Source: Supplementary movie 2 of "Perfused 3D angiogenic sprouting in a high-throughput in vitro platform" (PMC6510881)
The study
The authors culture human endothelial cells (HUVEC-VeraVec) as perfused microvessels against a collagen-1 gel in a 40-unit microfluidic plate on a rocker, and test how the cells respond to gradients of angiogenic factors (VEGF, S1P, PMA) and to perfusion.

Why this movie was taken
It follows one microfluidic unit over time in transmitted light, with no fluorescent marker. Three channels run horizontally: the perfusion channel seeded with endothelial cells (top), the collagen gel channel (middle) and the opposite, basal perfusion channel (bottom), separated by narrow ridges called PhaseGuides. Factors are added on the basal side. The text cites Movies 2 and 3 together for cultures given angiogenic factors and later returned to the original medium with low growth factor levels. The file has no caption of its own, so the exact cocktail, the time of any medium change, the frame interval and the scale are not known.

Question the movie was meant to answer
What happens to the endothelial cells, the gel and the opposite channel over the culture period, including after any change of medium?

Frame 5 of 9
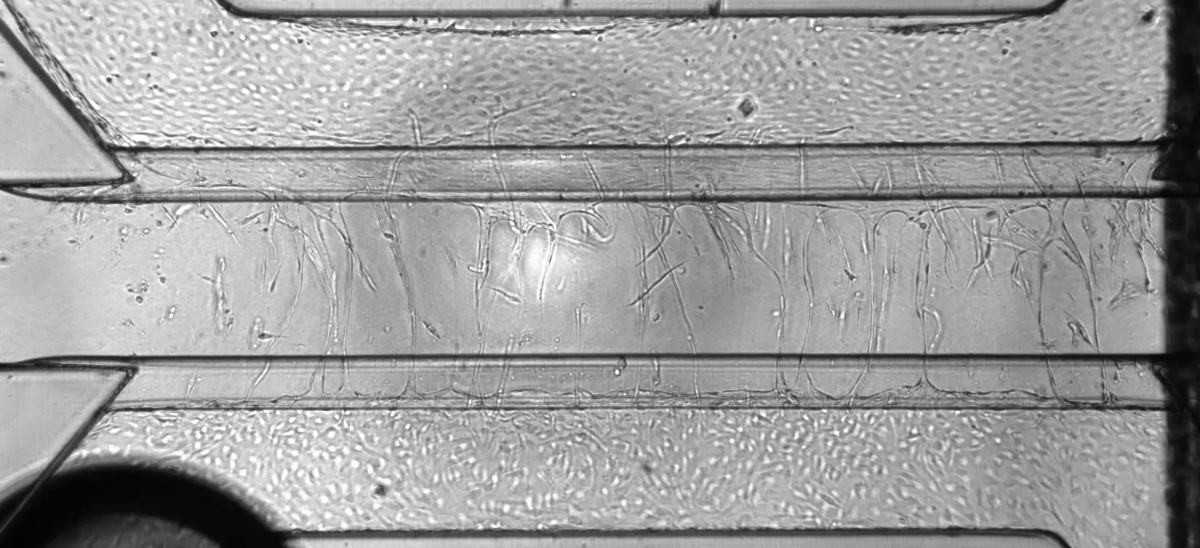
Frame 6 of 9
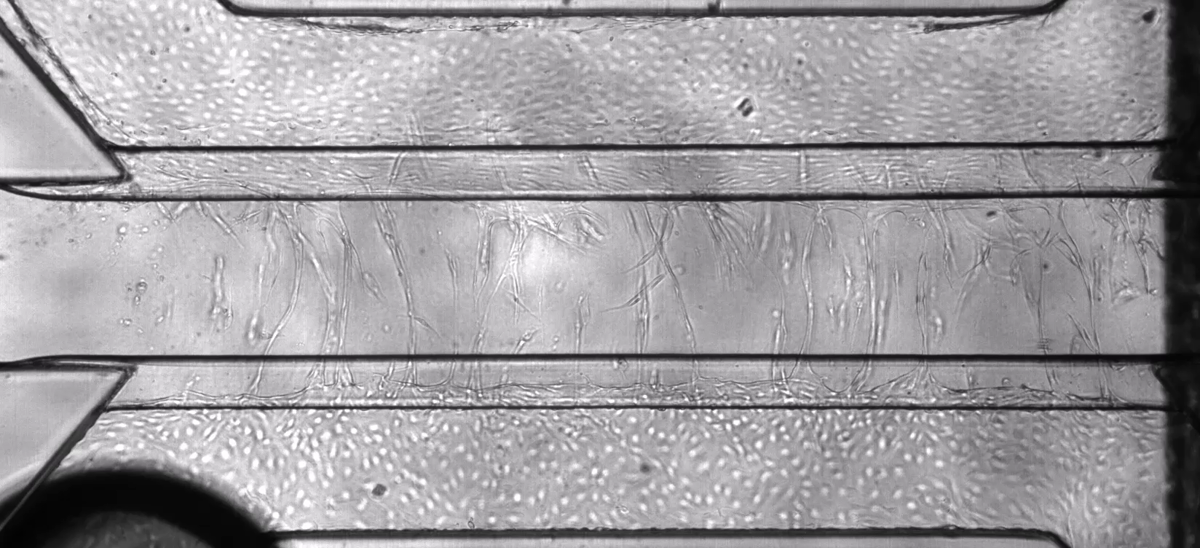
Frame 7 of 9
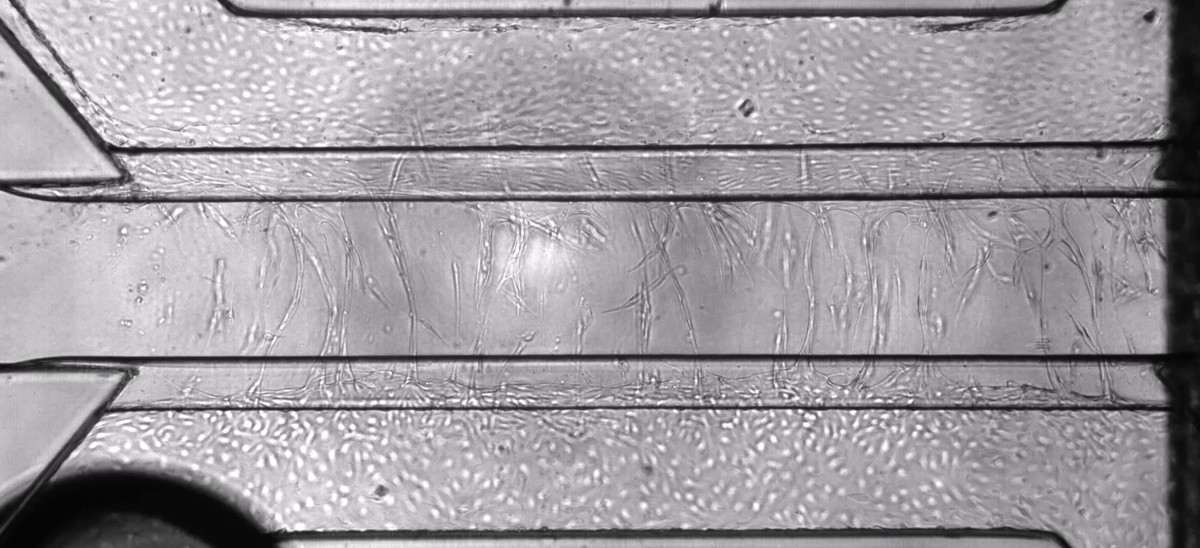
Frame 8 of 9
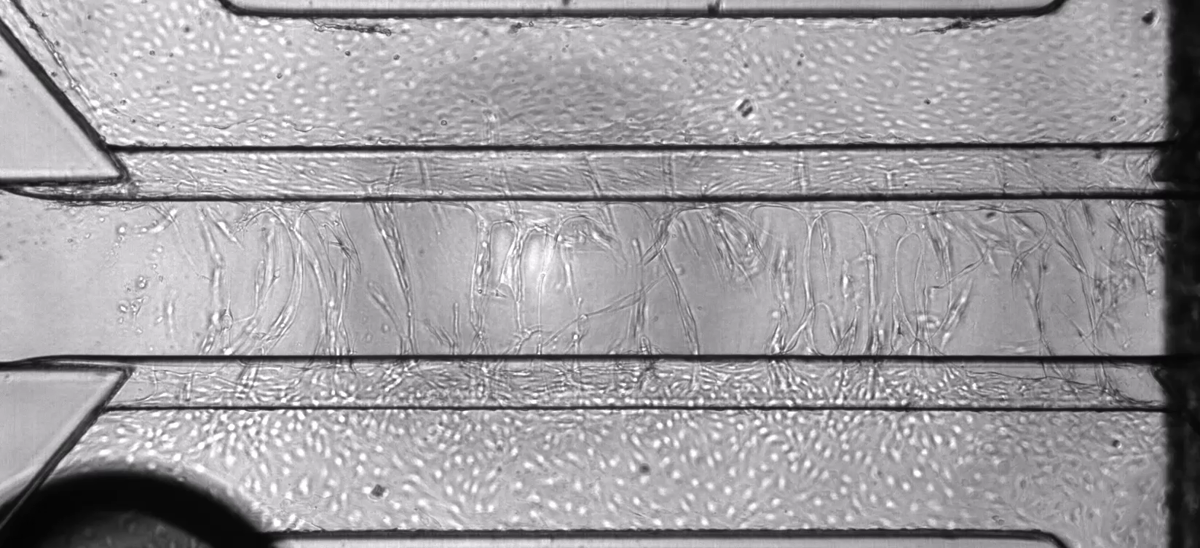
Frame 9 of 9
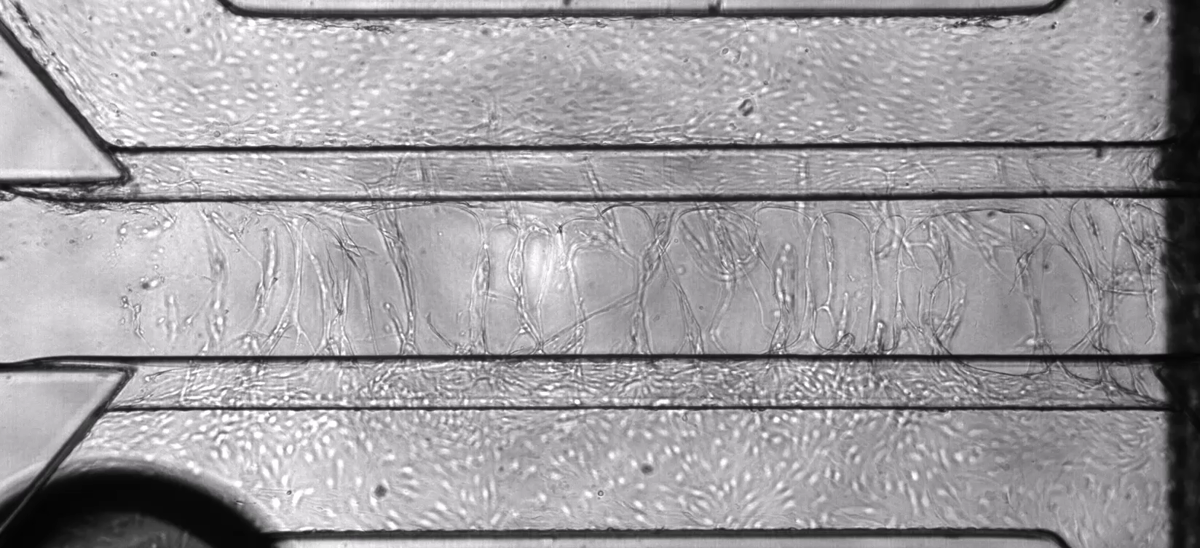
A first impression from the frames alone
A lull in remodelling is followed by late reactivation on both sides of the gel. Seen: strand number and position change little in frames 5-7. In frames 8-9 the basal lining jumps forward, new links form in the gel, bridges thicken, and cells in both channels look more elongated and swirled by frame 9. Inference: change in both channels and the gel within about two frames suggests a shared trigger, such as medium exchange, renewed factor or altered flow, rather than separate local events. An uneven frame interval could also create a false pause and burst. A companion unit in the same study took the opposite late course, with its lining withdrawing, so the late state is not fixed by the earlier invasion.

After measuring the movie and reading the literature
Pruned vessel network thickens again in one unit
In one of two filmed cultures, a network of vessel sprouts that had been heavily pruned later thickened and gained new strands near both edges of the gel, while the other culture did not; the apparent pause before it may simply be two pictures taken close together in time.

Endothelial sprouts cross the gel, line the far channel, and are then largely pruned. The first reader saw a lull in frames 5-7, then reactivation in the gel and both linings, and inferred a shared trigger.

What cannot be tested comes first. There are no time stamps and no medium log, so neither the lull nor a trigger can be checked against real time, and only two comparable units exist.

The late gel change is real in one of those two. Strong strand texture falls from 0.58 of gel area (frame 4) to 0.29 (frame 6), then 0.32, 0.46 and 0.49. Between frames 7 and 9 it rises in ten of ten column tiles; in the companion it falls in ten of ten, after a slight rise at 7->8. Device edges are equally sharp in frames 6-9 and the rise survives matched blurring. Close views show thicker bridges, short strands, arches and cross-links.

I first thought the regrowth came mainly from the new basal lining. That failed: bottom-third gain exceeds top-third gain in only six of ten tiles (p=0.49), and lining cover on the ridge does not predict gain in the gel next to it. Gains are largest at both edges, less in the middle. This fits the reader's idea of a change on both sides of the gel, though not its cause.

The lull is weaker. Only 6->7 is quiet, in all three compartments of both units, which suggests a short interval; that is inference. The top lining turns over strongly at 5->6 (though focus also changes there), gel texture already creeps up at 6->7 (nine of ten tiles), and the basal lining advances throughout frames 5-7, with its largest step at 7->8.

A reactivation of cells in both channels is not supported. Basal cells elongate at frame 9 in both units; the top change is within error.

Renewed growth in this unit, from a difference in factors, flow or lining state, is the best account at about 50%; the cause is untested. Factors were replaced every 2-3 days, so an ordinary explanation is ready to hand.

The source reports pruning and widening (Fig. 4) and cites Movies 2 and 3 for retained integrity. It does not describe regrowth or divergent units; all its figures were checked. The nearest outside result is corneal revascularization from surviving vessels (PMC6863948). What is left as new is a post-pruning rebound in one of two chip units. Decisive: time stamps, medium log and labelled cells across replicate units.

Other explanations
A. Reverse sprouting from the new basal lining as the main source. For: arches and short strands beside the basal ridge. Against: no significant basal excess over the apical side; lining cover on the ridge at frames 7 or 8 does not predict local bottom-third gain (rho 0.07 and -0.11, n=20 column bins). 20%.
B. Uneven interval alone. Explains the quiet 6->7 step in both units. Does not explain gain in main with loss in companion, unless the units were imaged at different times. 10%.
C. Ordinary slow thickening and proliferation with no new trigger, continuous since frame 6. For: gel already slightly up at 6->7 (9 of 10 tiles) and basal lining already moving in frames 5-7. Against: not in companion; step at 7->8 is four times larger, but without times that is not a rate. 15%.
D. Focus or contrast. Against: steady device edges, blur test, new objects visible. 3%.
E. Non-endothelial contaminants or loose cells; no marker, so not excluded. 2%.

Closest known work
Nearest outside the source: PMC6863948 (opened), rat cornea: after regression, surviving vessels reactivate, widen and sprout. Same: regrowth of a partly regressed network from surviving vessels. Differs: in vivo, known regression and re-induction, no gel between two lined channels. PMC6510881 (source, opened): same experiment; pruning and some widening, no regrowth. PMC11767722 (opened, passages): perfused HUVEC lumens grow, are pruned, then stabilise and erode; no second growth phase in the passages read. PMC7370283 (opened, word search only): similar assay, no match for pruning or anastomosis. PMC8705798 (abstract only): monolayers prepared on both gel walls contribute to bridges. Left as new: a rebound after pruning in 1 of 2 units of this chip, cause unknown.

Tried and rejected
My first reading, regrowth mainly from the basal side, was tested and dropped: tile-wise bottom-against-top and ridge-to-gel local correlation both failed. Whole-frame differences: insensitive. Fixed-position correlation: jitter-sensitive, replaced by tile matching. Channel orientation order: no clear jump specific to this unit. Aspect ratio as two-sided reactivation: basal rise in both units, top intervals overlap. Ridge mask alone: counts strands and edges as lining. Dating by Fig. 4a,b: no match. Companion frame 4 is out of focus and unused.

